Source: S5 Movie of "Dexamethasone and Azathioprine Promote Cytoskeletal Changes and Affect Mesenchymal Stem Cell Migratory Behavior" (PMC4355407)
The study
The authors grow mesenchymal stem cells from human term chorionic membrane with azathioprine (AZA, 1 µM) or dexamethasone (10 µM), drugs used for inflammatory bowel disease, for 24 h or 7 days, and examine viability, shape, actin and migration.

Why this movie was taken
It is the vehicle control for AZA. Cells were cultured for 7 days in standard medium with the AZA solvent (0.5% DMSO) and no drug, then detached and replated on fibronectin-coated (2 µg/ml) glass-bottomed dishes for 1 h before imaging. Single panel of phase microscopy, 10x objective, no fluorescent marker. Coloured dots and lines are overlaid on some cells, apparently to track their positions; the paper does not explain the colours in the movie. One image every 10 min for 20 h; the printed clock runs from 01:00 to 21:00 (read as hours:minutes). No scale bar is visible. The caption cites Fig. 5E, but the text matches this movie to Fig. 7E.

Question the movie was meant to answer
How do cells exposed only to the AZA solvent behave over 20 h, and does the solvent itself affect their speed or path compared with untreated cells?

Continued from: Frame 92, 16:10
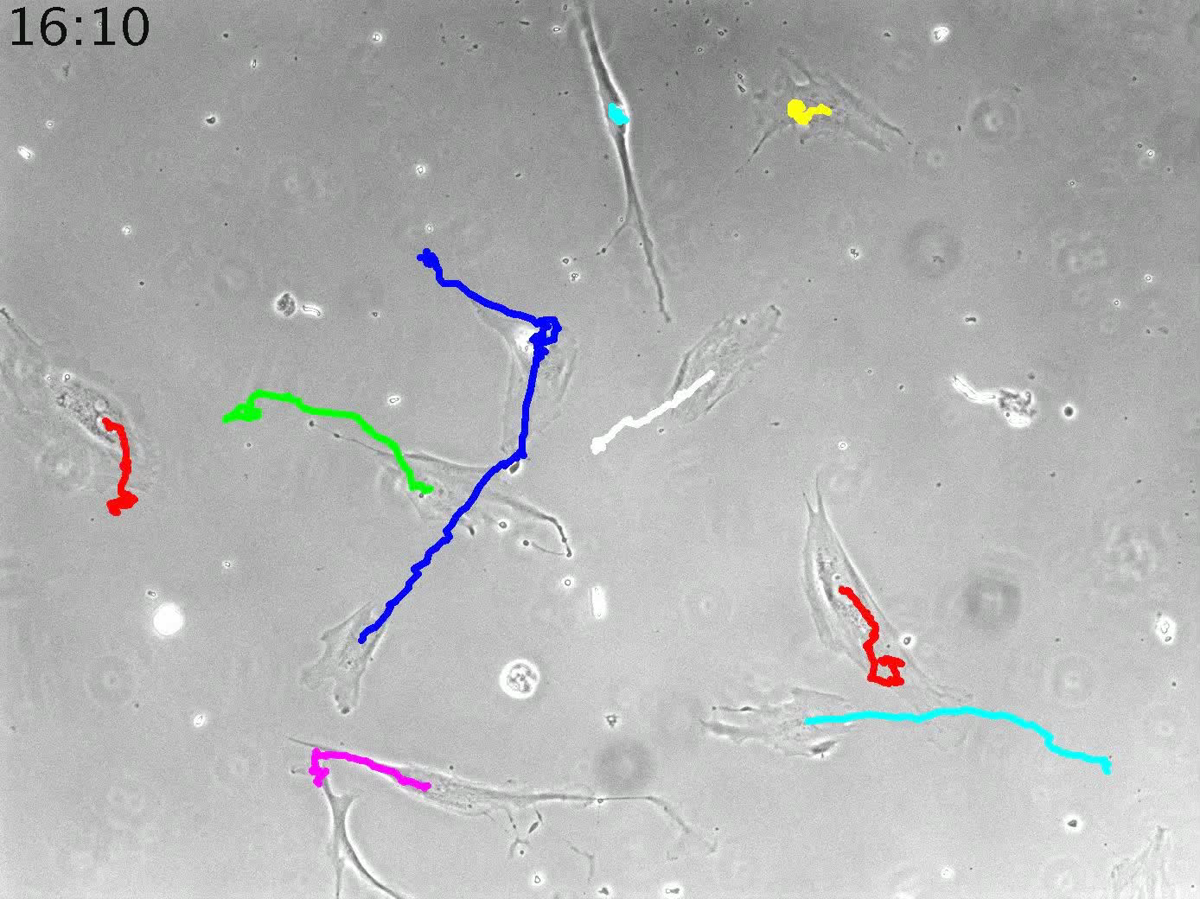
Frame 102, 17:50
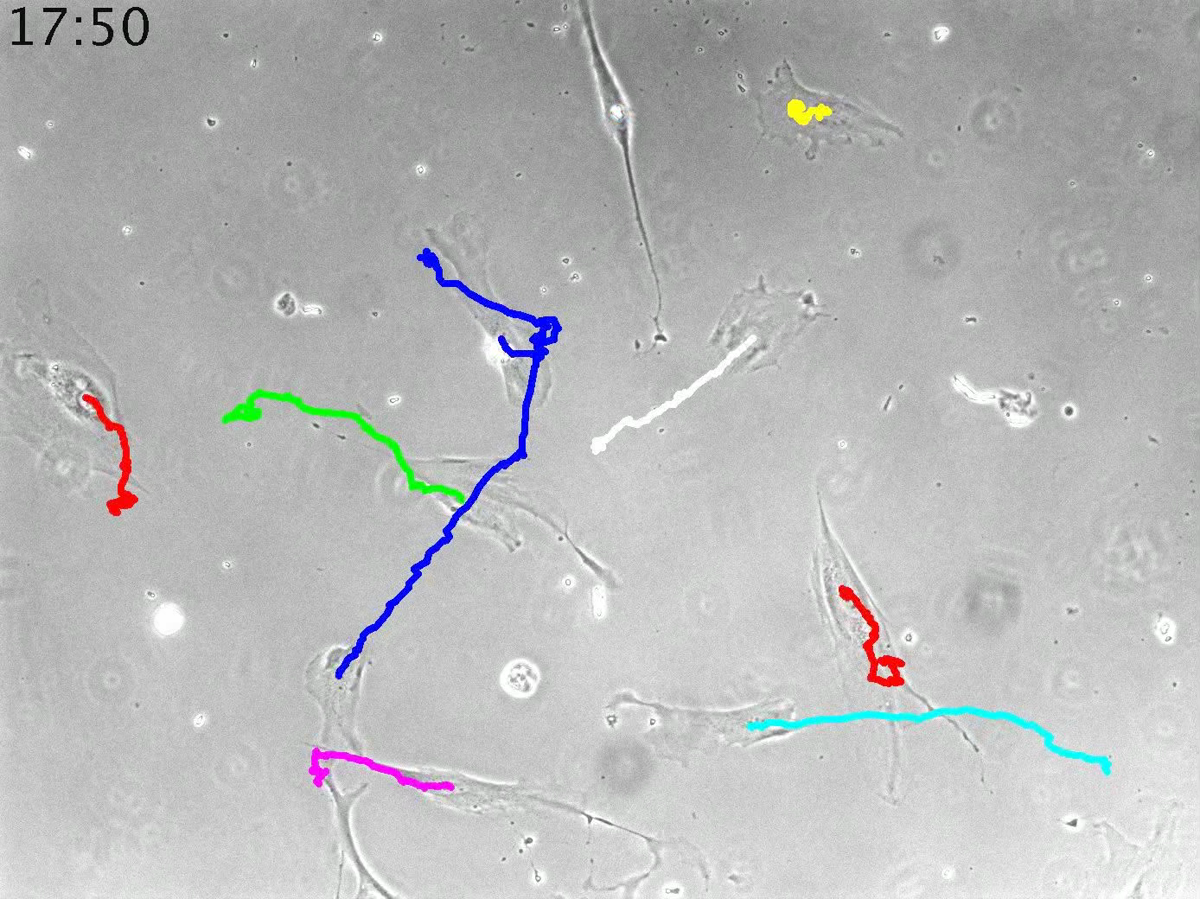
The cells keep remodelling their fronts, and contact now coincides with slowing in the central cell. Its leading lamella narrows into a stalk that meets the lower-edge cells by about 17:20, and its body almost stops soon after. Contact inhibition of locomotion could explain this, although it crossed its neighbour's arm earlier.

That neighbour qualifies my statement that thin arms fail readily: its arm thins by 17:00, then its end opens into a small fan by 17:30 and reaches well beyond the old tip by 17:50. Probably retained adhesions supported renewed Rac-Arp2/3 growth.

The presumed daughter merges its forked front into one broad lamella and keeps travelling. The serrated-edged cell also advances, its tail drawing in by 17:50, consistent with myosin II rear release. The cell above the central pair instead shifts sideways and extends a process back toward its earlier path. The re-polarising broad cell grows thin rear processes without travelling. The upper-edge spindle's track ends by 17:00 although the cell remains visible, so that is not departure.

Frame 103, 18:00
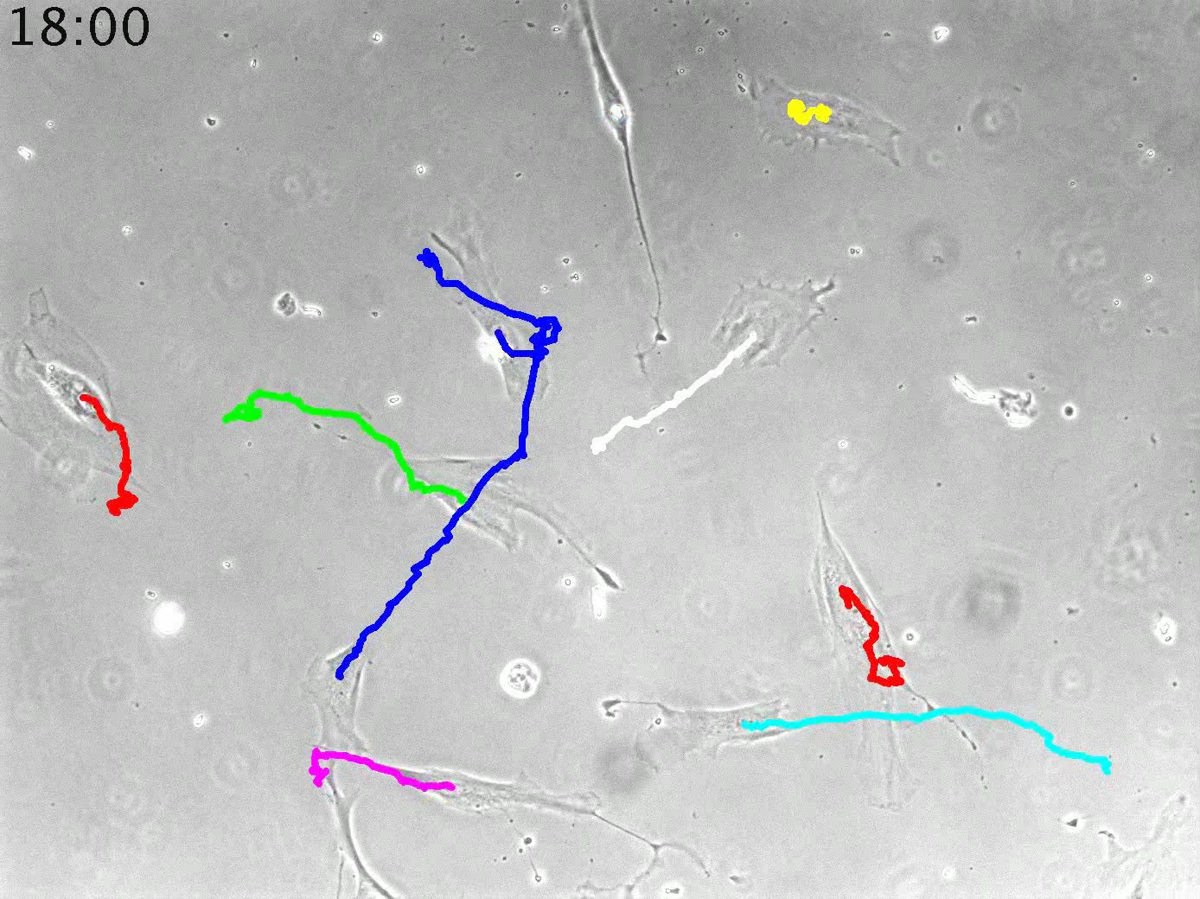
Bodies hardly move in these ten minutes while protrusions are redistributed, and two recently opened fronts narrow again. The central cell's neighbour condenses the small fan at its arm tip into a dark knob without shortening the arm, so its spreading was brief. The presumed daughter's broad front thins to a narrow arm ending in a small hooked tip, although its body still inches forward. Probably Rac-Arp2/3 growth faded locally while tip adhesions held; earlier tips like these have reopened, so neither commits to retreat.

The central cell still touches the lower-edge cells with almost no displacement. Its rounded rear draws to a point as a thin lamella spreads along one flank. This suggests growth redirected sideways from the blocked front, as contact inhibition would predict, but one interval cannot establish a turn.

The many-armed cell near the upper edge withdraws its tall peak and becomes more elongated without travelling. The upper-edge spindle reopens a small fork at its beaded tip, so that end remains active.

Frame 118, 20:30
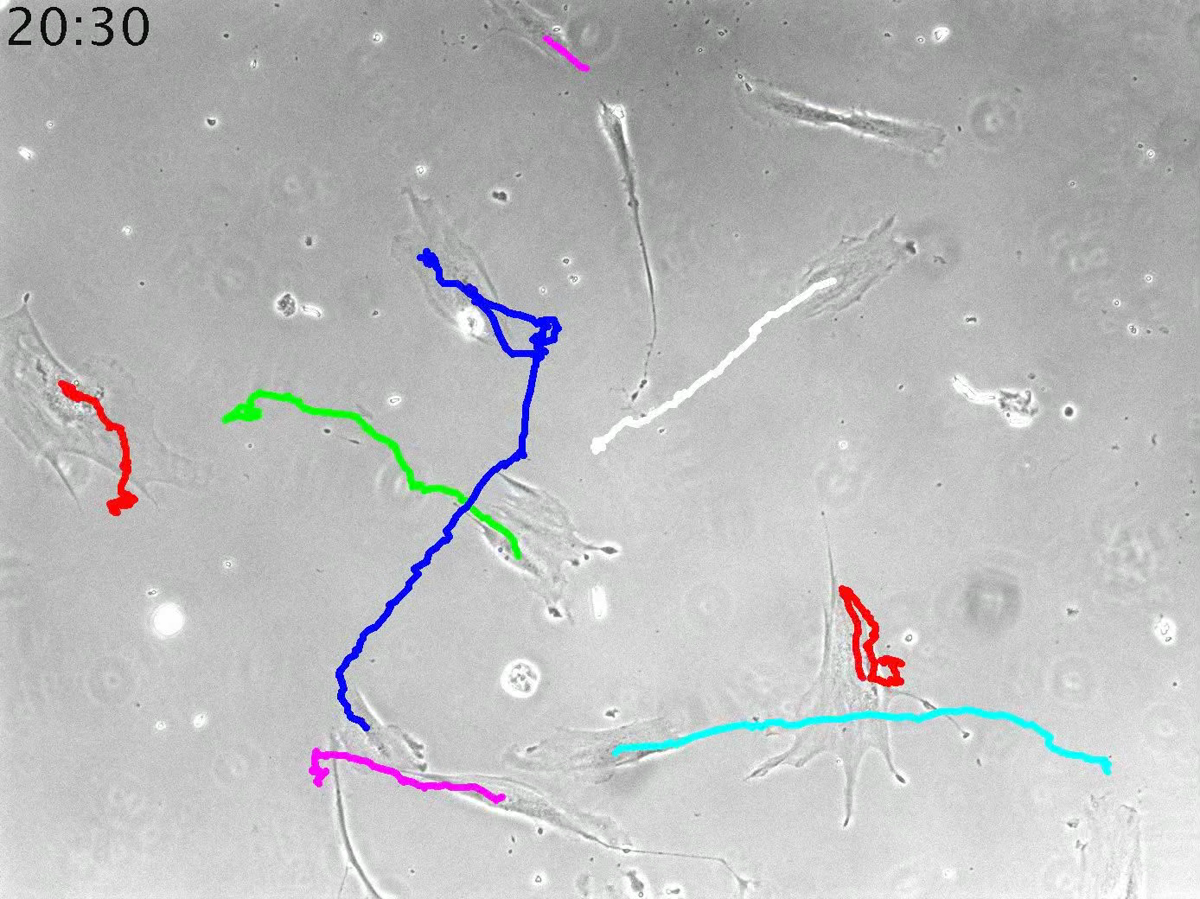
Two nearly stationary cells most likely divide in this interval. The upper-edge spindle rounds into a phase-bright body held by threads at both ends by 18:20-18:40 and pinches into two lobes by 18:50. From 19:00 one lobe spreads along the old process toward the field edge. It is tracked from 19:40, stays joined by a thinning bridge at 20:00 and parts by 20:10; the other keeps the long arm and its beaded tip. Two lobes appear inside the rounded spindle before the moving body spreads, so a daughter is more likely than an arrival from outside.

The many-armed cell narrows by 18:50, rounds by 19:20, shows two bright lobes by 19:40, and respreads as a thin, end-to-end pair by 20:30. Neither cell's stillness meant dormancy, and chromosomes are unlabelled in both.

Sustained fronts keep producing travel in the presumed daughter of the first division, which rebroadens its lamella, and in the serrated-edged cell. The central cell slowly turns to run alongside the lower-edge cell it met, supporting contact-guided redirection. The re-polarising broad cell backtracks and sprouts several splayed arms, and the cell above the central pair returns along its old route.

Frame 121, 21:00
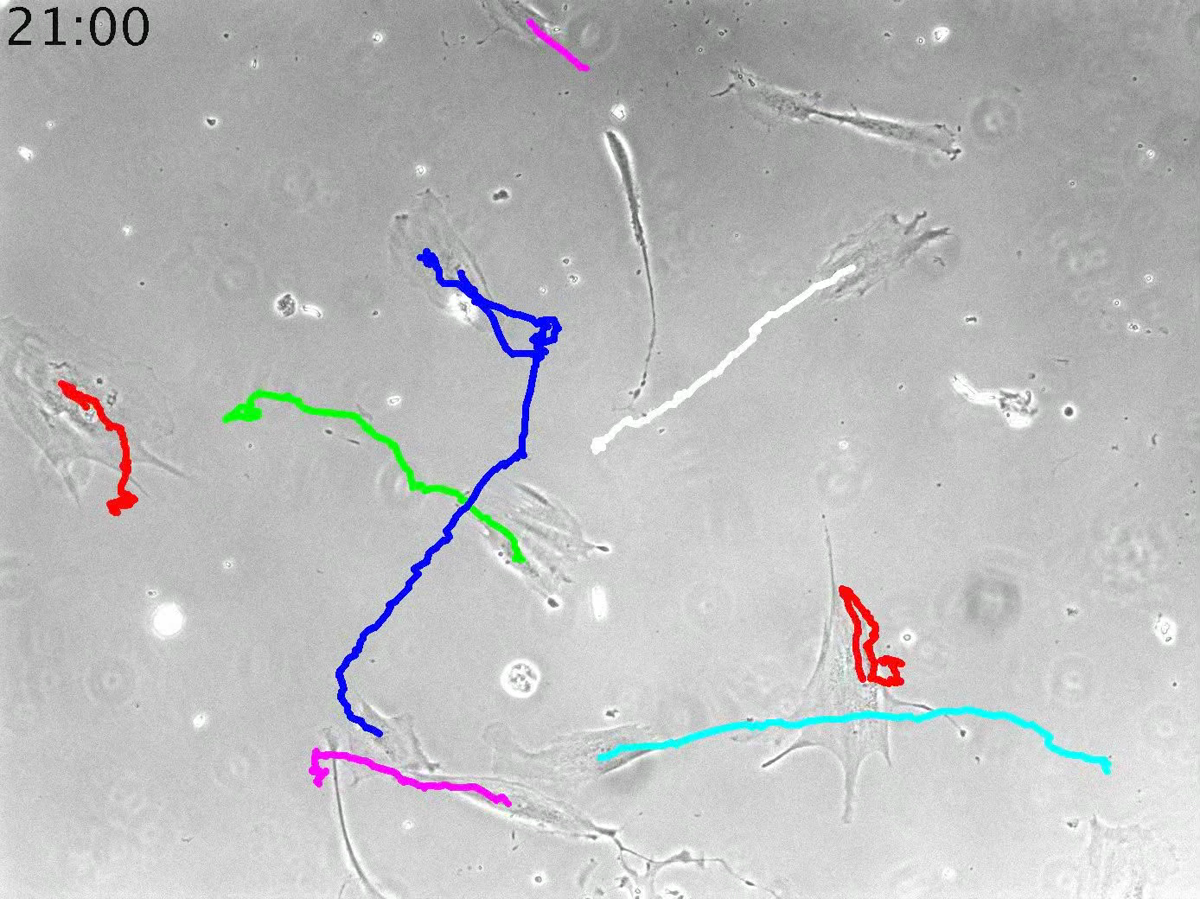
The daughter that stayed on the upper-edge spindle's old axis now lets go of its body end. The small fan there thins by 20:40 and is gone by 20:50; that end then draws in, smooth and rounded, while the far beaded tip stays anchored. Myosin II contraction after adhesion loss would explain this. It moves the daughter toward the inherited arm, away from its sister, which keeps advancing toward the field edge, so the two are dispersing in opposite directions.

The daughters of the many-armed cell grow spiky outer tips but still share a narrow waist, so they have probably not fully separated. The presumed daughter of the first division and the serrated-edged cell keep advancing behind lamellae. The cell above the central pair follows a pointed tip that opens into a fan, while the re-polarising broad cell shortens an arm without moving its body.

DMSO-exposed cells therefore polarise, migrate and probably divide over 20 h, with strongly individual paths. Whether the solvent changes speed or path still requires the untreated movie and pooled tracks.

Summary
These chorionic mesenchymal stem cells migrate by turning even spreading on fibronectin into one dominant front and then releasing the rear. Probably Rac-Arp2/3 growth builds the front, integrin adhesions hold it, and myosin II pulls the body forward; none of these is labelled here. Most cells had spread by 01:00, and many elongated by 03:30 while hardly moving. Until about 07:00, competing arms mostly cancelled each other. The central cell then ran about half its length between 07:20 and 08:00, and by 11:30 it was hauling itself across a neighbour's arm. From 13:00, cells with sustained broad lamellae travelled best. The serrated-edged cell, which began as a round disc, moved almost straight. The re-polarising broad cell kept switching fronts and ended near its start. Three cells probably divided: the lower-edge spindle (rounded by 05:30, two masses by 06:30), the upper-edge spindle (rounded by 18:20–18:40, two lobes by 18:50, daughters apart by 20:10) and the many-armed cell (rounded by 19:20, two lobes by 19:40). One unspread round cell probably died around 04:00–04:20.

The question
The movie answers this partly. It clearly shows how solvent-exposed cells behave: they spread, polarise, migrate and probably divide. Paths are highly individual. By 21:00 the presumed daughter, the central cell and the serrated-edged cell have long net displacements, while two cells have returned close to their starting points. Comparing 01:00, 09:20, 16:10 and 21:00 shows that long travel mostly came after the early reshaping phase. This movie alone cannot show whether DMSO changes speed or path. In the untreated companion movie, cells also elongate and extend competing arms, and the overlaid tracks advance at broadly similar rates. That argues against a gross slowing by the solvent. It compares only one field of each, the fields differ in cell spacing, and some tracks start late or end early through departure, around division or for no visible reason. A subtle change in speed or straightness needs pooled, complete tracks.

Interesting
1. The presumed daughter of the 06:30 division, tracked from 07:00, had the largest net displacement of any tracked cell. A daughter of the upper-edge spindle also moved off quickly after 19:40, although its mother had barely moved for 17 h. Division may reset adhesion and polarity. I am fairly sure of the divisions, but the link to motility rests on two daughters. Label chromatin and compare mothers, sisters and non-dividing cells.

2. Cells left rods and beads behind (10:10, 11:50–12:10, 14:30). One arm regrew to its abandoned bead by 13:30, and the cell above the central pair returned along its old route. In other work, migrating fibroblasts deposit integrin-anchored membrane tracks that guide cancer cells [PMC10431708], so remnants may guide later movement here. The abandonment is clear; guidance is speculative. Label membrane and integrins, then offer cells remnant-bearing and clean fibronectin.

3. The central cell crossed a thin arm around 11:30, yet slowed at the lower-edge cells by 17:50 and later ran alongside one. Cells may respond differently to arms and bodies. Confidence is low to moderate, from one cell. Score many contacts by type, then repeat with N-cadherin or Eph signalling blocked.

